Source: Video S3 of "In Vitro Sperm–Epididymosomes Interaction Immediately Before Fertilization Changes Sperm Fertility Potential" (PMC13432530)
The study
The authors collect epididymosomes (epEVs, small extracellular vesicles from epididymal fluid) from the cauda epididymis of bulls, incubate them in vitro with frozen-thawed bovine cauda epididymal sperm, and test sperm-epEV contact, sperm microRNAs and embryo production by IVF.

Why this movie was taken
It is a cropped excerpt of a longer time-lapse (Video S2) following live sperm mixed with epEVs at 1000 epEVs per sperm in Talp-Sperm medium, under a coverslip. Green is PKH67, a membrane dye used to label the epEVs; blue is Hoechst 33342, a DNA stain used on the sperm; the grey image appears to be transmitted light. Single panel, Leica Thunder fluorescence microscope, 63x objective. Images were set to be taken every 4 s, in consecutive 15-min videos over 3 h; where this excerpt falls is not stated, and there is no visible clock or scale bar. The authors added two arrows about one motile sperm: dashed for where it starts moving in the field, solid for where it stops.

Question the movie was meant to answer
What is the relation between green epEVs and a sperm cell while that cell is moving?

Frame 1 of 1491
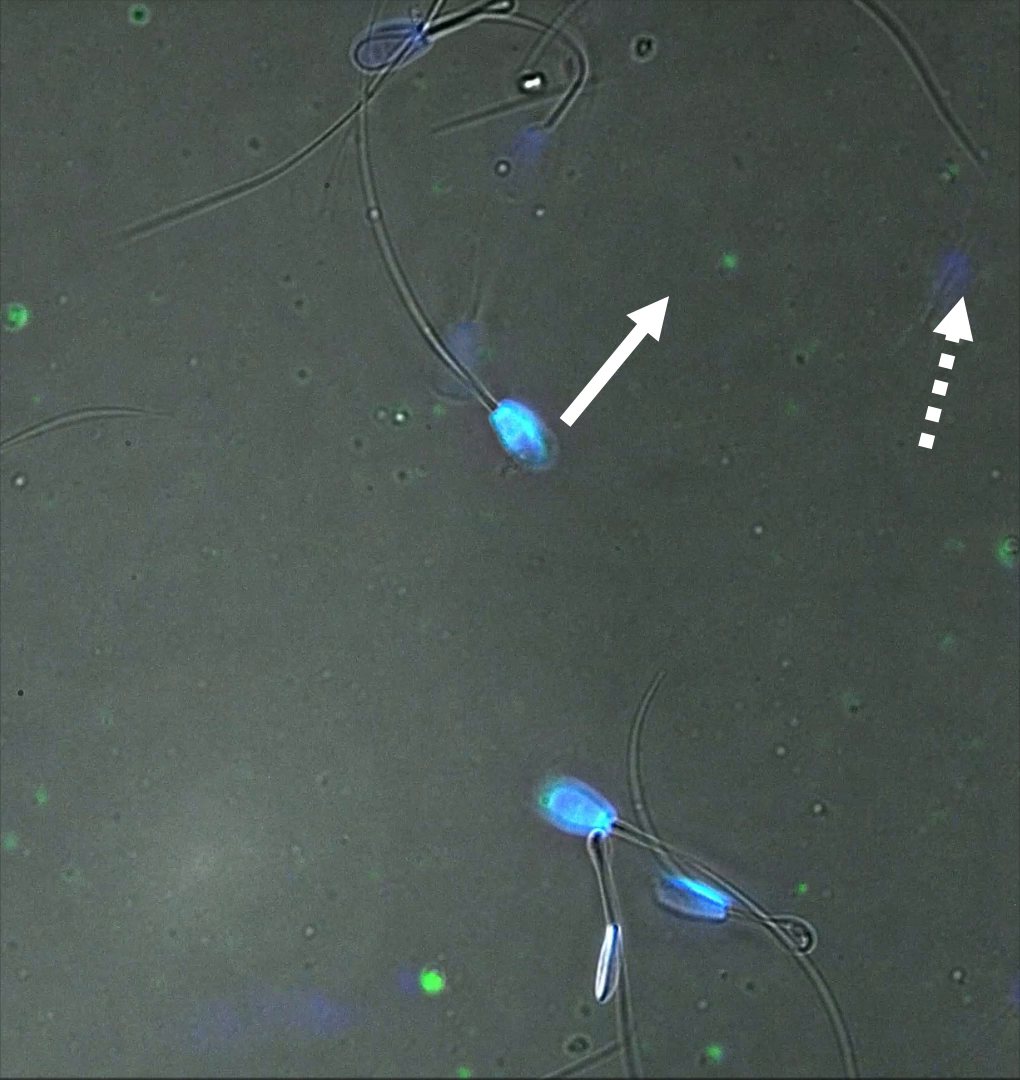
Bull sperm finish maturing in the epididymis, where their condensed nuclei are essentially silent, so they depend on outside sources for new membrane proteins, lipids and small RNAs. Epididymosomes are thought to be one such source, docking on the sperm membrane and perhaps fusing with it. Here cauda sperm, already stored and then freeze-thawed, meet added vesicles in Talp-Sperm, and the test is whether contact forms and lasts while a flagellum is driving the cell through the medium.

At this moment most PKH67 particles lie free between the cells. The largest is about 3 µm across, a sizeable fraction of a sperm head's width and far above a single vesicle, so the larger ones are probably vesicle clusters or dye aggregates; defocus also enlarges some. Two well-focused heads carry PKH67 signal over the Hoechst-stained nucleus, one with a small spot near its tip. This fits vesicle attachment or dye transfer, but overlap in one image cannot separate binding from uptake or a particle lying above the cell. Several tails are sharply bent or looped, perhaps from osmotic or freeze-thaw stress. A faint, blurred nucleus lies beside the dashed arrow, out of focus or moving during exposure, with no vesicle resolved on it; because the arrow is drawn over the whole excerpt, this need not be the sperm the authors mean.

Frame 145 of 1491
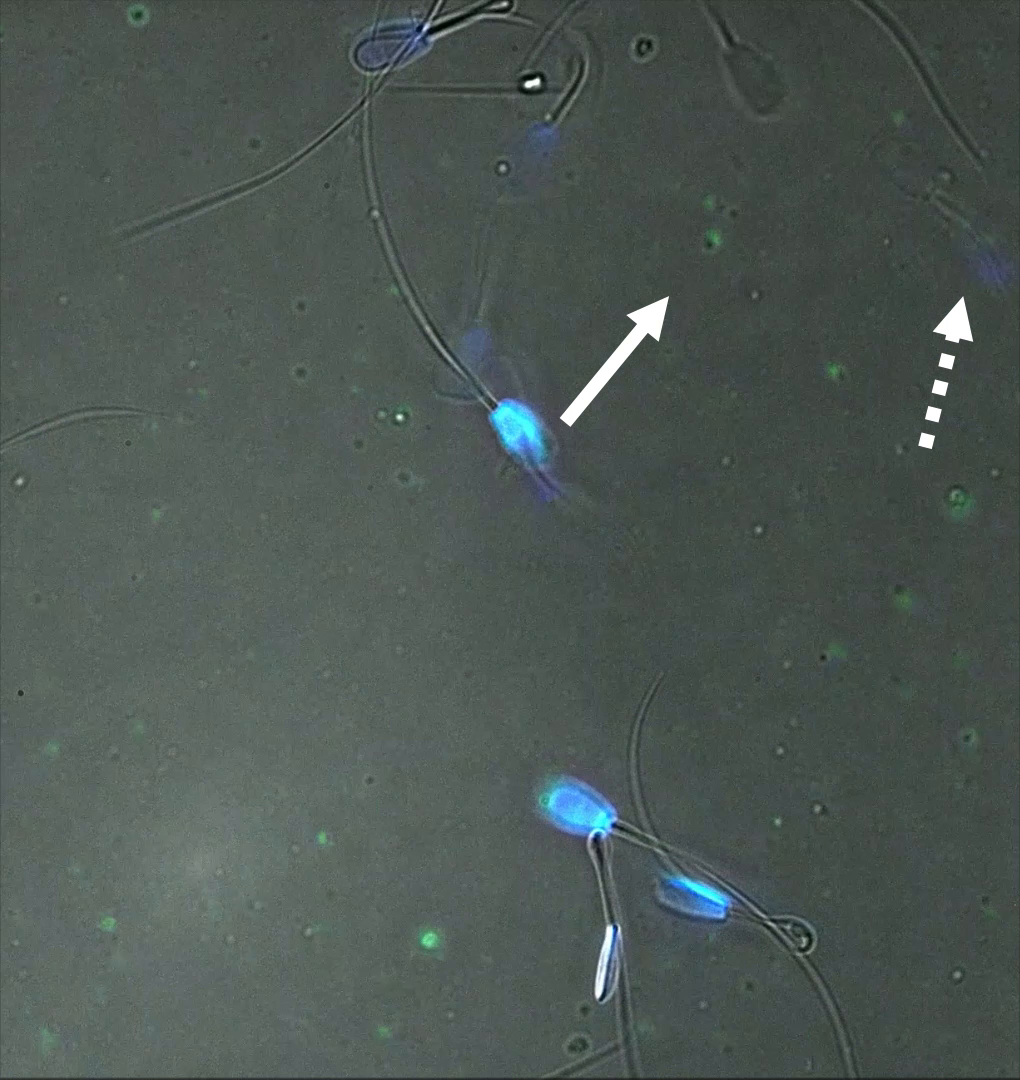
The sperm have split into swimmers and cells held in place, and a new swimmer has just entered beside the dashed arrow. The opening frames repeat one still, so only six new images make up this interval. Some thawed cells still have the ATP and working axonemes to swim: one crosses from the field's edge toward the bright upper held head, gaining one to two head-lengths per image, slow for a bull sperm if images really are 4 s apart. The blurred cell first seen beside the dashed arrow swims away early. The newcomer's head then appears at the arrow's tip; its Hoechst-stained nucleus trails its outline by more than a head-length because the channels were exposed at different times. A faint PKH67 streak near it at the end could be attached or merely passing. A pale head with no Hoechst signal probably reflects the same delay.

Among the held cells, one near the upper tangle bends its flagellum while its head shifts little. On the motionless lower head, the PKH67 spot near the tip stays put while free particles drift or leave focus. That strengthens the case for attachment, though not for fusion.

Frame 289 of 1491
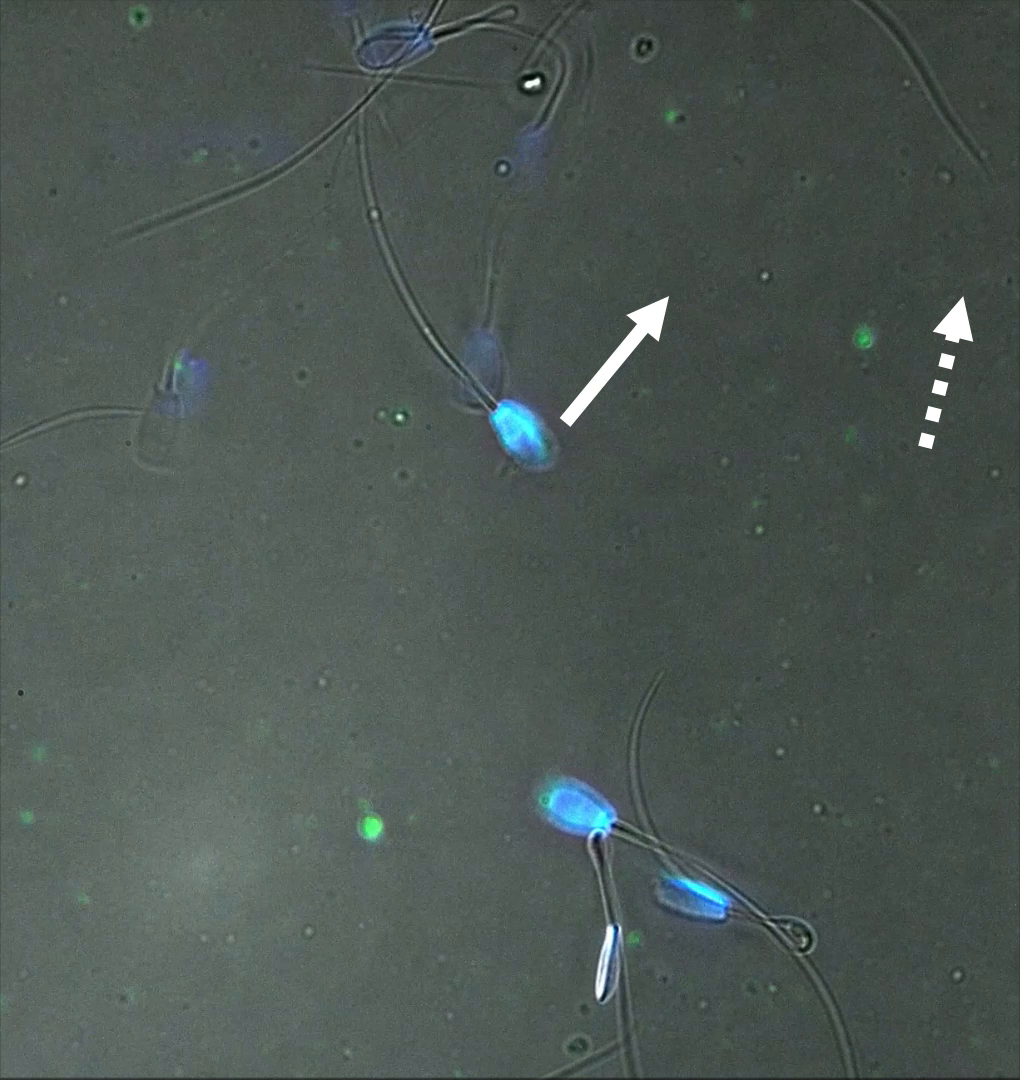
The sperm that entered beside the dashed arrow is carrying PKH67-labelled material as it swims. It can be followed from image to image past and over the upper tangle of held cells to the long tail at the opposite edge, about 100 µm in all at roughly 8 µm per image. A PKH67 spot shows beside its Hoechst-stained nucleus in most of these images and keeps to one side, the cell's right as it swims. A free particle would not hold one flank of a cell crossing the whole field, so attachment is likely. Its outline runs ahead of the nucleus because the channels were exposed at different times, so the exact site cannot be placed. The spot was present as soon as the cell could be resolved, so docking itself was not seen.

Free particles behave differently: the brightest one, probably a cluster, drifted only about one and a half head-lengths and kept going in and out of focus, as expected of slow flow plus Brownian motion.

The motionless lower head keeps its PKH67 spot. Held heads stain much more strongly with Hoechst than swimmers, probably from better focus and longer dwell, but perhaps also from damaged membranes, which could take up PKH67 passively.

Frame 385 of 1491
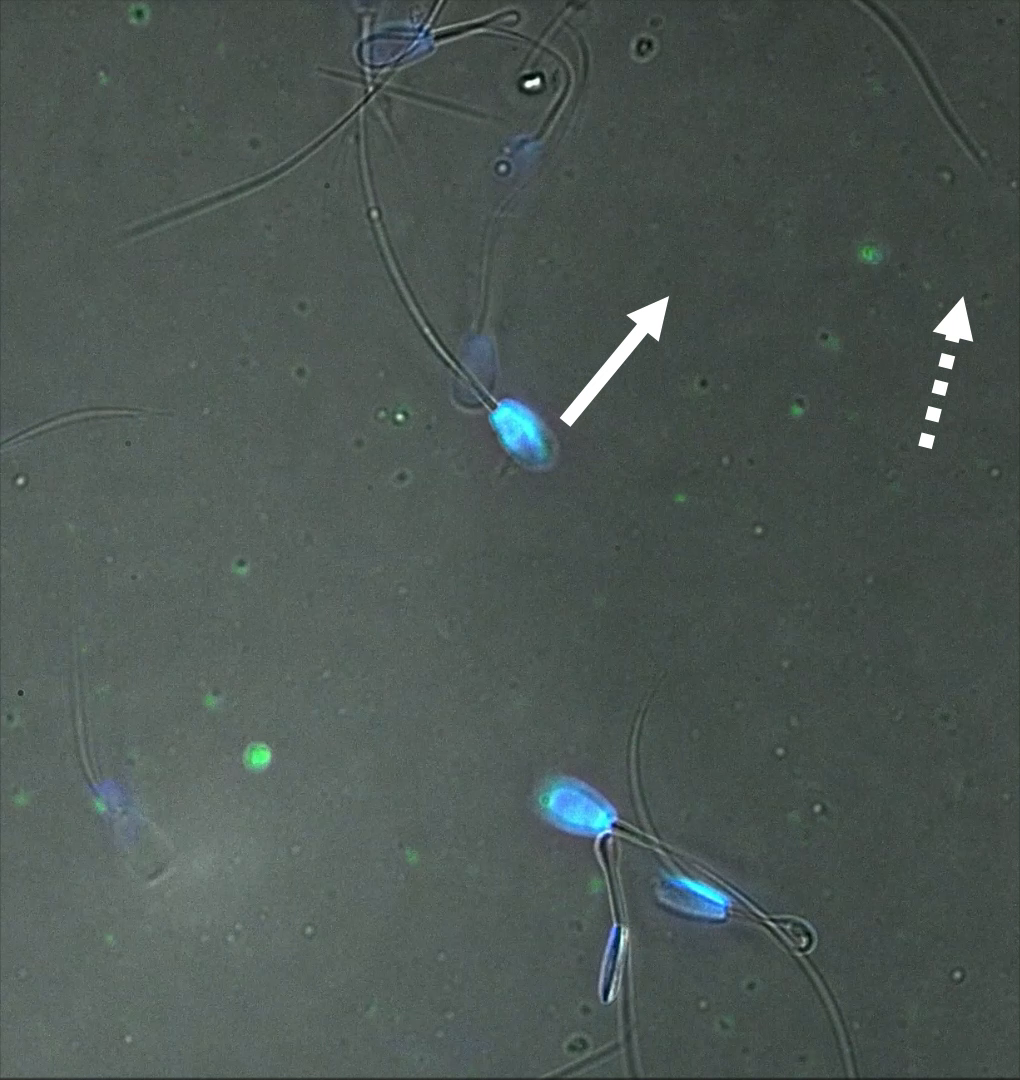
The carrier sperm keeps its PKH67-labelled material as it bends onto a new course, which makes chance passage very unlikely. It travels head first for nearly six head-lengths, about 50 µm at some 7 µm per image, its tail trailing, and a PKH67 spot stays beside the rear of its Hoechst-stained nucleus, on the same flank as before. Free particles, including the bright probable cluster, meanwhile drift more slowly in another direction, so shared flow cannot explain the pairing; the spot must hold against drag and flagellar beating.

The spot's small shifts against the nucleus probably come from separate channel exposures, so its exact site, back of the head or neck, is unresolved. In mice, epididymosomes tether behind the acrosome (PMC6474069), whereas dye-labelled bovine epididymosomes have been reported to load the acrosome and midpiece (PMC3681974). Dye held in a residual cytoplasmic droplet or damaged membrane is an alternative, and fusion remains unproven.

If images are 4 s apart, this cell makes under 2 µm/s of headway, weak for a bull sperm, perhaps because thawing damaged it or the glass slows it. The motionless lower head still keeps its own spot.

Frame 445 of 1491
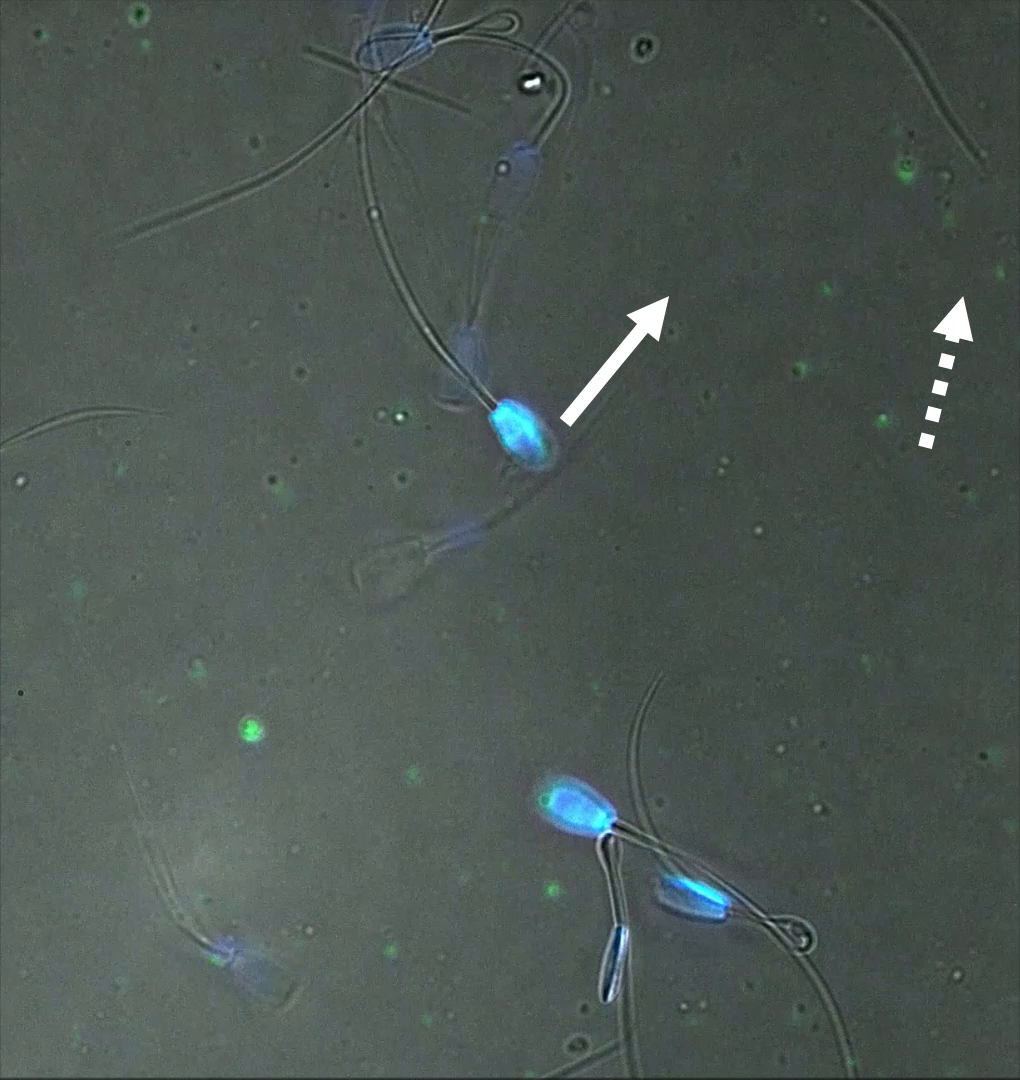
The swimming sperm keeps its PKH67-labelled material, so the attachment outlasts continued flagellar thrust. The cell advances a little over two more head-lengths along a curved path, its headway falling from about 7 to about 4 µm per image, and the spot follows at the junction of head and tail in every image. Staying with the cell on the same flank through a turn weakens the chance-passage explanation further, but a droplet or damaged neck membrane holding dye would also follow it.

A second sperm now swims past the bright held head, covering several head-lengths over a few images, markedly faster than the carrier. It shows no resolvable PKH67 spot, so association is not universal, though blur could hide a small one. Load from one spot is unlikely to explain the speed difference, since the carrier itself moved faster earlier with its spot; freeze-thaw damage or contact with the glass is likelier.

The brightest free particle barely drifts and now looks lumpy inside one outline, supporting an aggregate. The motionless lower head keeps its spot.

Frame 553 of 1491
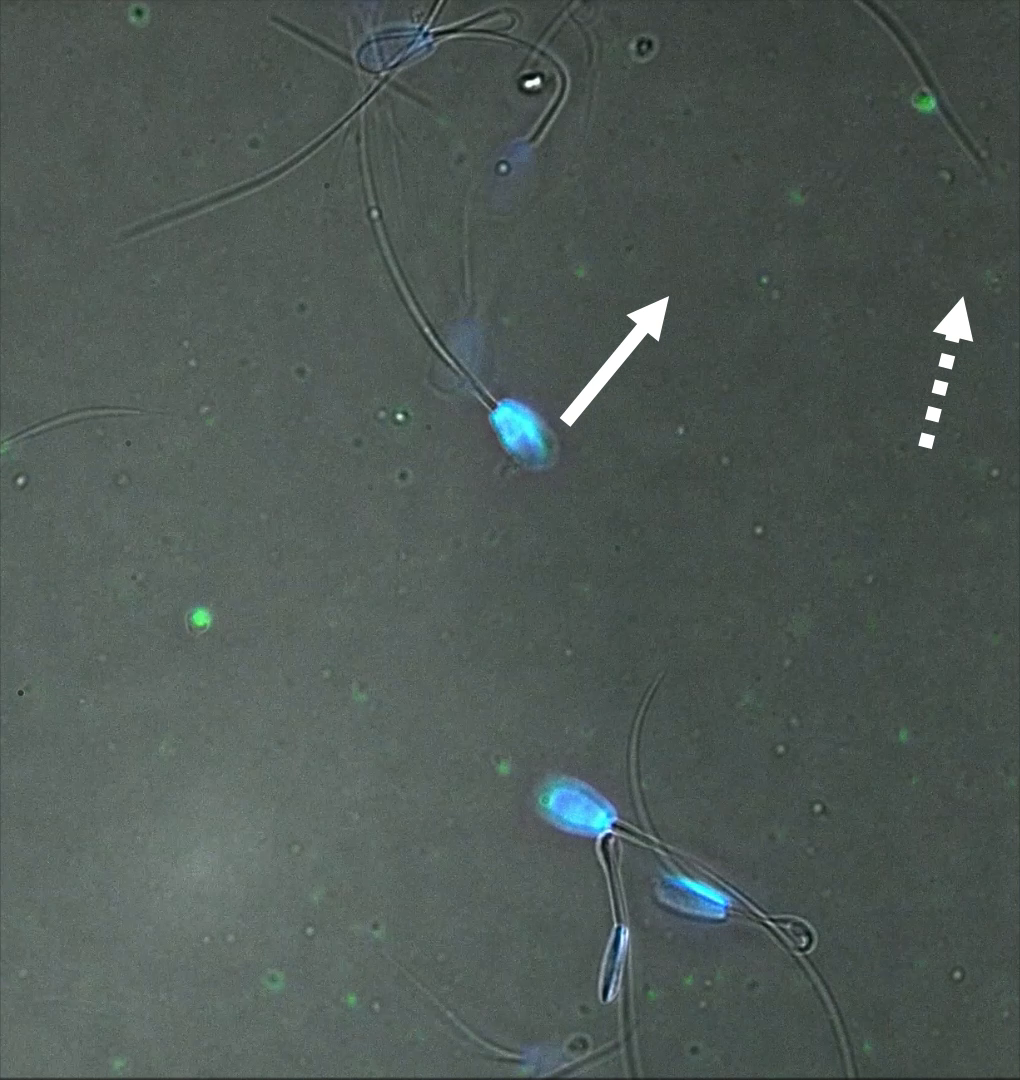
The carrier sperm still generates thrust and still appears to hold its PKH67-labelled material, though the signal weakens at the end. It swims about four more head-lengths at a steady 4 µm or so per image, bending its course until it runs along the field's edge with its tail trailing. PKH67 recurs beside the rear of its nucleus, strong in mid-interval and then dim but still on the same flank of the blurred head. Defocus or separate channel exposures explain the dimming better than release, although free particles passing close to the tail make some sightings ambiguous.

The faster swimmer has left the field, covering roughly twice the carrier's distance while both were visible, still without clear PKH67.

Two large free particles now drift the same way, about one head-length or more, so slow flow adds to Brownian motion; the brightest no longer "barely drifts". One ends beside a held sperm's tail, showing how passive transport can bring vesicle material to a cell, though overlap does not establish binding. The motionless lower head keeps its spot despite this flow.

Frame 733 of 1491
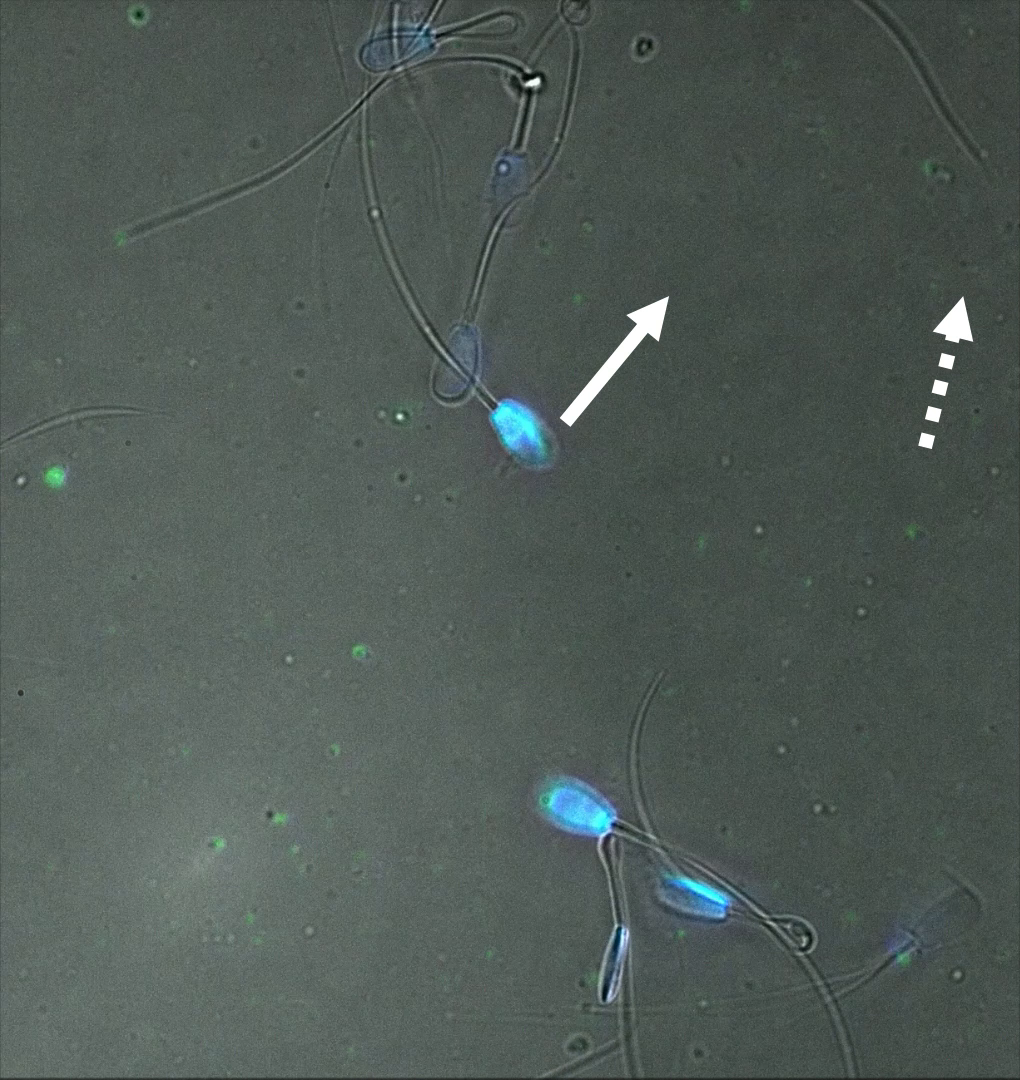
The carrier sperm is still swimming with its PKH67-labelled material, so the earlier dimming of the signal was probably defocus, not release. It travels about five more head-lengths, crossing held sperm's tails twice. The spot is dim during the first crossing, then sharp on the same flank, on the trailing side of its nucleus, in every image to the end. Its headway drops by about half just after the first crossing, from roughly 4.5 to a little over 2 µm per image, and stays low, perhaps from contact, glass drag or flagging ATP supply. It keeps turning the same way, as sperm beating asymmetrically near a surface often do.

The bright free aggregate drifts more than two head-lengths in another direction, again ruling out shared flow. The particle that had reached a held sperm's tail lingers along it for about six images, then moves off, so that meeting was passing contact, not stable binding. Attachment therefore seems selective in site or chance, though a dye-holding droplet remains possible on the carrier. The motionless lower head retains its spot, while a tethered cell in the upper tangle still flexes.

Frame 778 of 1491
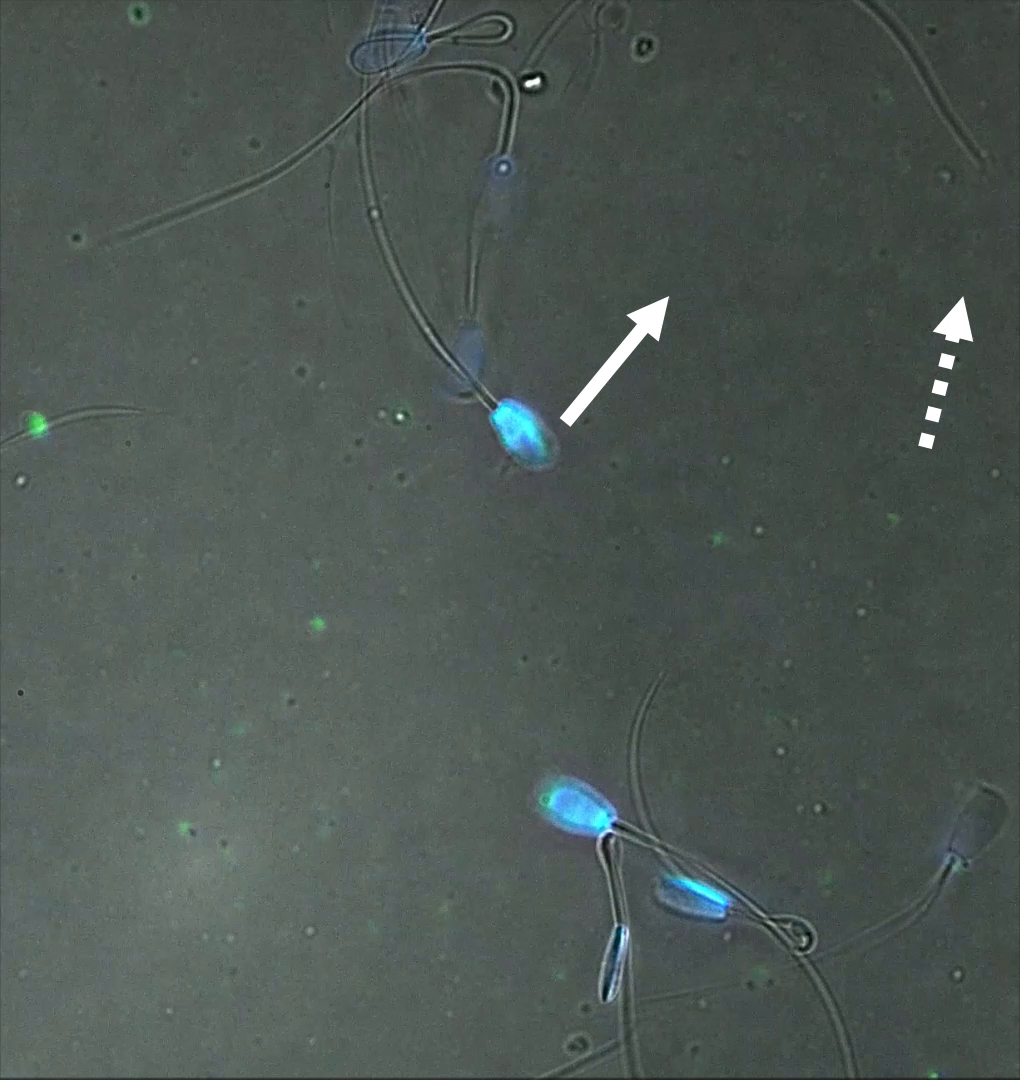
The carrier sperm still swims, now seen clearly enough, head and tail, to place its cargo. It advances a little over one head-length, turning further the same way along its curved path. At about 3 µm per image its pace is no slower than since the tail crossing, so whatever cost it speed there, declining ATP, freeze-thaw damage or drag at the glass, has not worsened; one cell cannot tell these apart. A PKH67 signal remains at the head-tail junction, fainter at the end. With less movement between channel exposures, this favours the neck over the side of the nucleus as its site. The neck is also where a residual cytoplasmic droplet can sit, so that alternative remains.

The bright free aggregate drifts more than half a head-length onto a held sperm's tail. The earlier tail meeting proved transient, so this overlap is not yet binding. Other free particles drift away from the carrier's direction. In the upper tangle, a flagellum flexes and two heads lose focus, suggesting residual axonemal activity, while the motionless lower head keeps its PKH67 spot.

